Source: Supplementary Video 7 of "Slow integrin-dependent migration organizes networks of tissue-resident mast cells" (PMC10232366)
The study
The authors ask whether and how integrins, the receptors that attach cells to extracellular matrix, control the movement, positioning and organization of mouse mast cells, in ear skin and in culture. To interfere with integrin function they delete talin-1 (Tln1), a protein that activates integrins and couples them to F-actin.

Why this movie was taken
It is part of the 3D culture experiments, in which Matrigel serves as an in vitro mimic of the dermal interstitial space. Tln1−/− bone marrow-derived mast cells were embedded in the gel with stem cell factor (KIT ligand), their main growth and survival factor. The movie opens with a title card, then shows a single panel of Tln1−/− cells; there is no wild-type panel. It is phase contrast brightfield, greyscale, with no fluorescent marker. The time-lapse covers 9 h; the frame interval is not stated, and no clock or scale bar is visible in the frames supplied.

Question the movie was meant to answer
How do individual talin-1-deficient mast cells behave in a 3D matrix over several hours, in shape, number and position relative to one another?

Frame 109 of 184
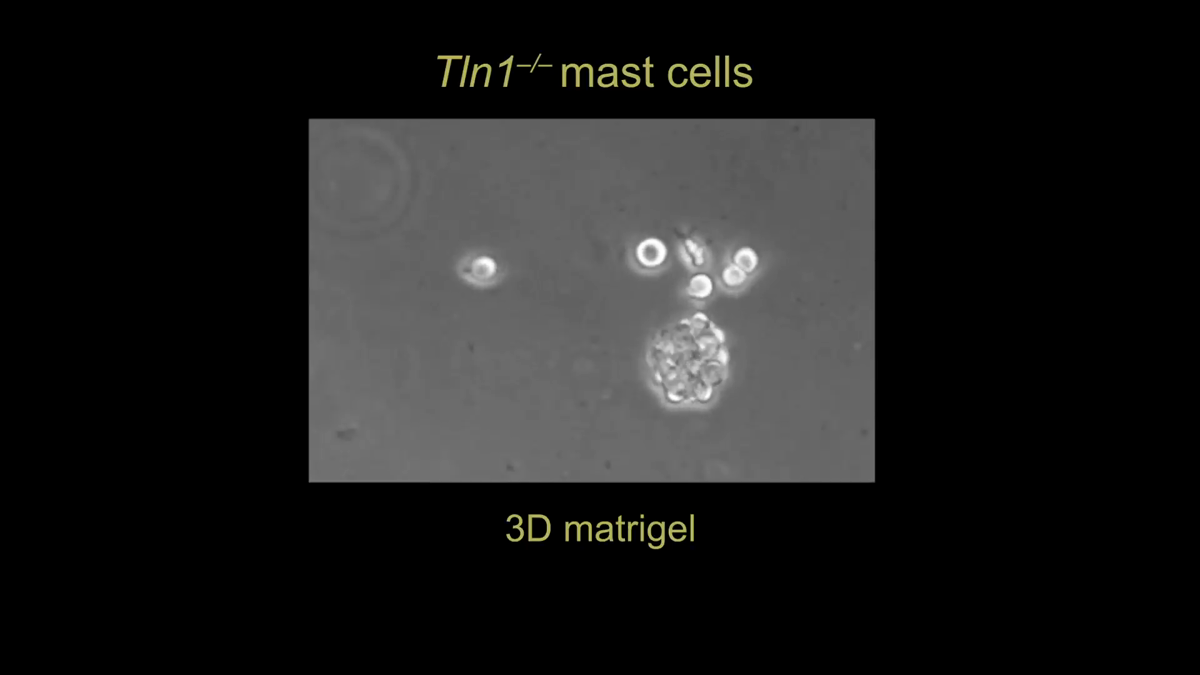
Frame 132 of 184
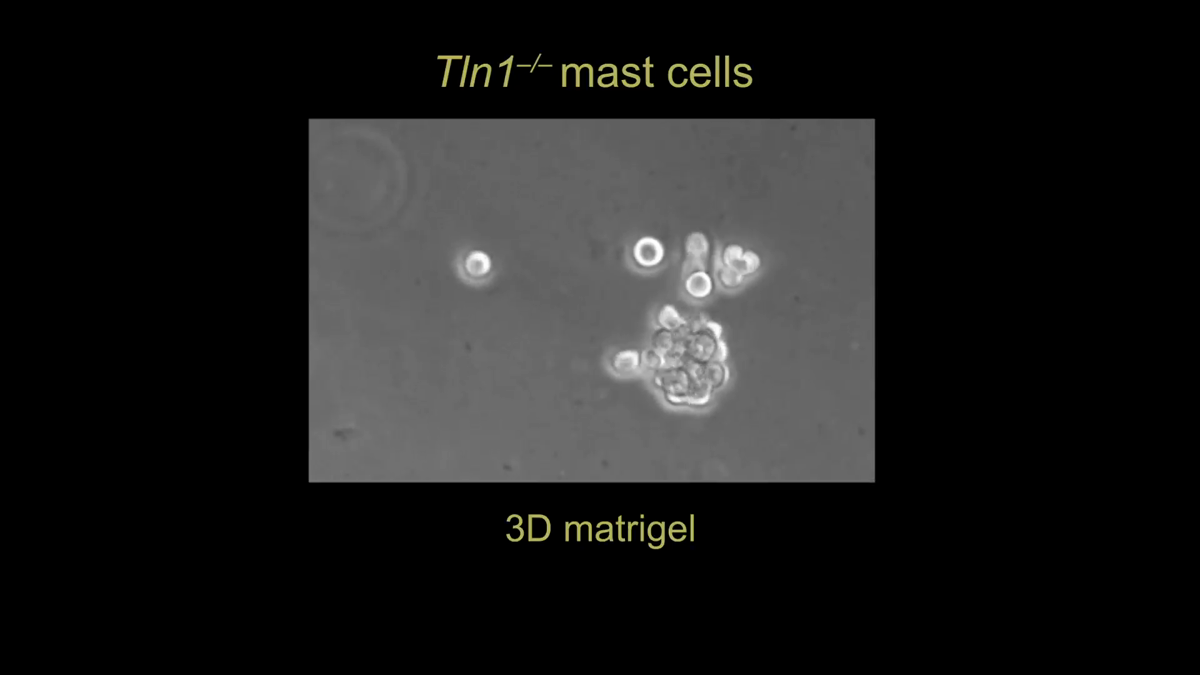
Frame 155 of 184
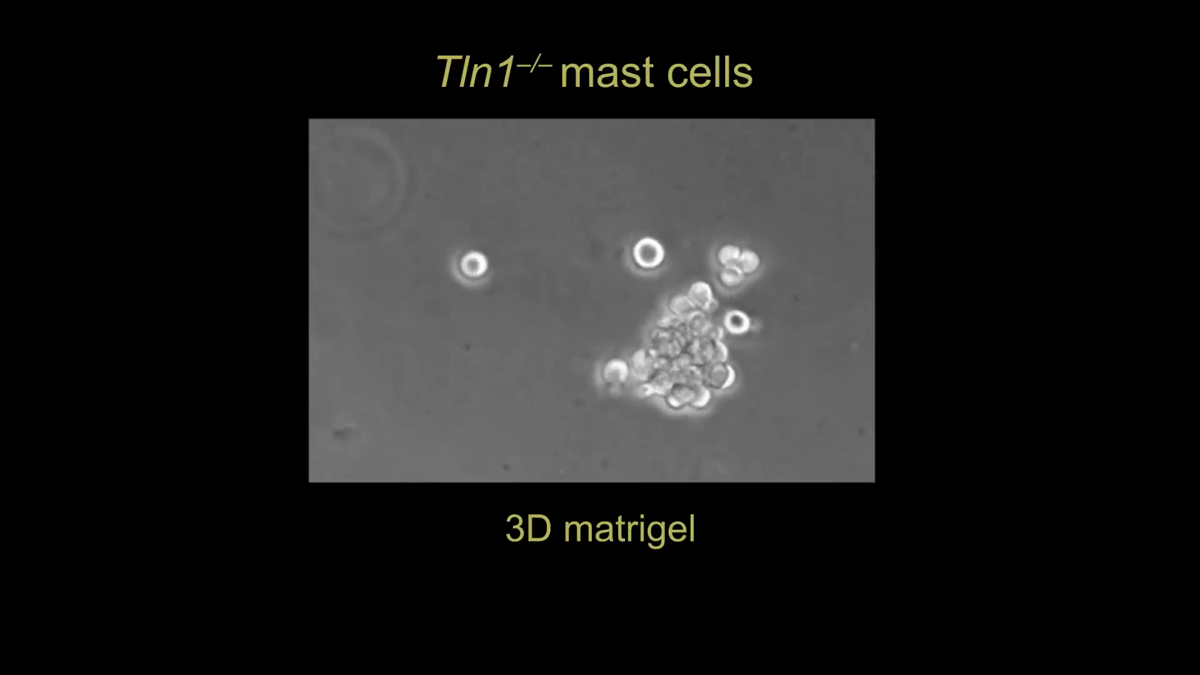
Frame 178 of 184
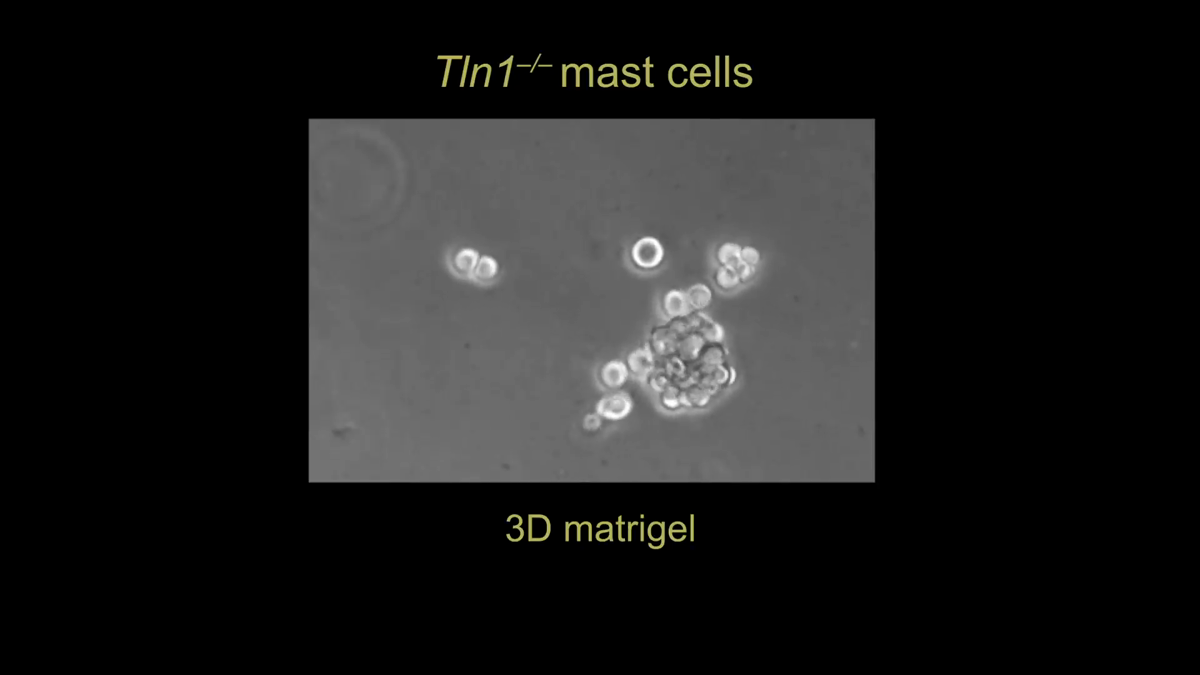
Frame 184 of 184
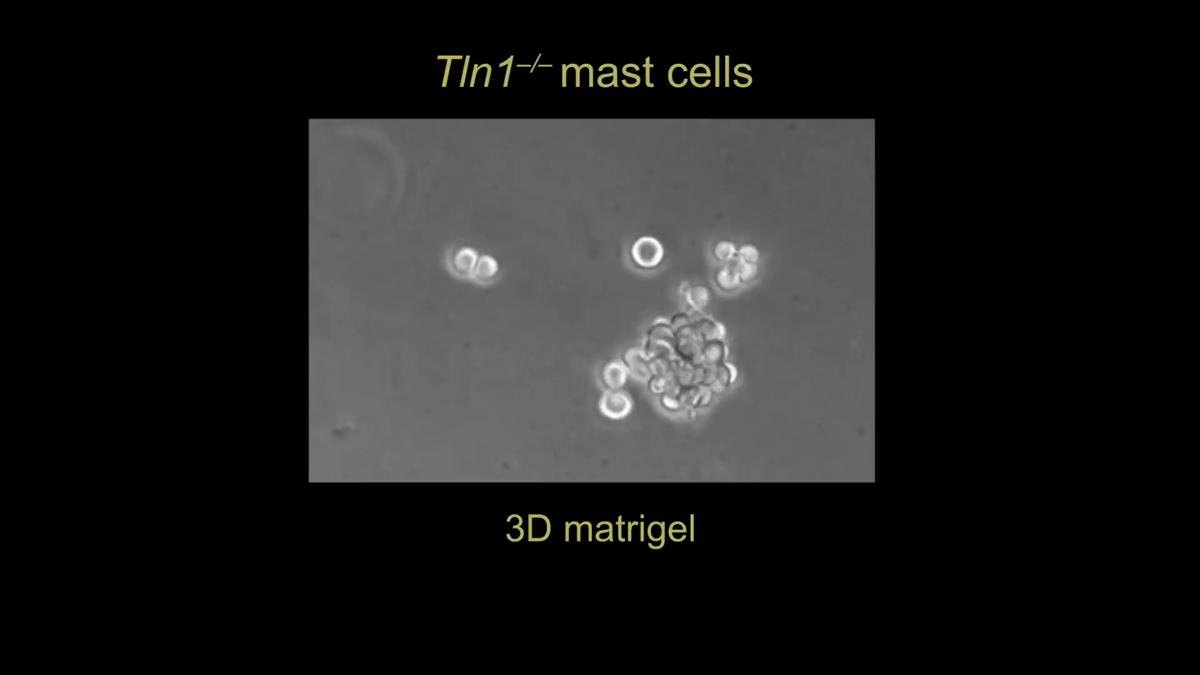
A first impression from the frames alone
Free cells go back to the cluster, so clusters may grow by recapture. Frames: the motile cell turns back, touches the second escapee, and a cell then lies along the cluster edge, rounds beside it (151–155) and flattens into it by 174. Another cell on the top merges by 181. Known: cluster growth here is presented as proliferation without dispersal. Inference: return by adhesion, opened tracks or a local cue would make clusters non-clonal and would add to the retention phenotype. Identities are uncertain during overlap.

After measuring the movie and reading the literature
A mast cell leaves its cluster, then returns
In a gel, one of three mast cells lacking talin-1 that clearly left a cell cluster turned back and touched the same cluster again about 22 hours after leaving, a path the authors already drew without comment; this one case cannot show that clusters grow by recapturing cells.

Mast cells without talin-1 cannot couple integrins to actin. In Matrigel they divide and mostly stay together. This movie was chosen to show a rare cell getting away. The first reader saw a later cell come back and proposed that clusters may grow by recapture. The test of that, two-colour cultures with many 3D tracks, cannot be done here.

The return is real, once. Three cells clearly leave this cluster. One, the authors' cell 1, does not come back. One stays just above it, drifts 4-7 µm back and becomes linked to it again through other cells. The third, X, leaves at frames 98-105, reaches 88 µm from the cluster centre at 124, reverses, passes the second escapee, rounds up beside the cluster at 149-161 and touches the edge at 167-168. A fourth cell nearly separates and rejoins. Identity of X is uncertain at two overlaps, but both candidates came from this cluster.

The title card's 9 h conflicts with Extended Data Fig. 6g, which uses the same sequence, rotated: its labelled panels match at 20 min per frame and 48 h. The trip therefore took about 22 h. That figure also carries an unlabelled green track that turns and ends where mine does. The authors plotted the return and did not discuss it; text and legends speak of escape.

The growth reading does not follow. X rejoined its own cluster, so it cannot make it non-clonal. The cluster envelope changed by less than one cell around re-entry, but this measure fluctuates more than that and cannot decide. X may not have entered intact: it became a dumbbell, then bright lobes at the edge. Near the cluster it made no approach for about 4 h, which is poor evidence for attraction. Against my reading, the second escapee and the fourth cell also ended in contact, as adhesion would predict, and the last leg of X left its outward path. The outer return lies within 5 µm of the way out, which any reversal would give at first.

I found no full exit and return in the Tln1−/− half of Video 6, though I did not search every cell. In skin, two-colour mice show unicoloured areas, which argues against much mixing.

The cause is untested. The likeliest account is a slow cell that reversed, perhaps in gel already opened, and met its nearby cluster. Path memory in other cells and CADM1 adhesion in human mast cells are precedents, not proof. Photoconverting one cluster would measure re-entry; two-colour mixing would show whether strangers are ever captured.

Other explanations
1. Attraction by a local cue, or capture by cell-cell adhesion on contact (about 20%). For: 1 of 3 returned, a second drifted 4-7 µm back and the near-detached 4th cell rejoined; human mast cells adhere to each other through CADM1. Against: no approach for about 4 h at close range; cell 1 did not return; left-hand cells moved out. Adhesion after a chance contact is compatible with the best account.
2. X passed above or below, died or fragmented, and was not integrated (about 15%). For: dumbbell, bright edge lobes, single displayed plane, no marker; area rise smaller than one cell. Against: it reaches the edge in similar focus and vanishes at the contact site.
3. Identity swap between X and the second escapee at f100-105 and f134-139: possible, but both came from the cluster and one ended at its edge, so the count is unchanged.
4. The cluster grew to reach its neighbours: likely part of the second escapee's renewed contact; not enough for X, which travelled about 60 µm inward.

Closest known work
PMC10232366 (opened) is nearest: same cell and same returning path in ED Fig. 6g, unremarked. Left as new: only the explicit statement that 1 of 3 escapees came back, and that the card's 9 h conflicts with the figure's 48 h. PMC3400039 (opened, passages): CADM1 homotypic adhesion in human mast cells; no gel, no escape and return. PMC8257581 (opened, passages): cells reverse at the edge of their visited area through their own footprints; patterned 1D/2D surfaces, other cells. PMC7764012 (opened, passages): review of mast cell adhesion molecules, including ICAM-3-induced homotypic aggregation; no 3D return. PMC7865010 and PMC6814789 (not opened): aggregation or merging spoils clonality of spheres and colonies in other cells.

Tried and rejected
Gradient-based cluster mask: area jumps as neighbours merged into it; replaced by a contrast mask that still includes attached escapees. Automatic gap to cluster along a line: 0-3 µm even when cells were plainly separate, because of phase halos, so not used. Cell 1 size readout in a check was off-centre and not used. First zooms were mis-placed, redone. No heading-bias test: one trajectory. My earlier statement that net traffic is outward is withdrawn: of 3 clear exits, 1 returned, 1 stayed close and in contact, 1 left.

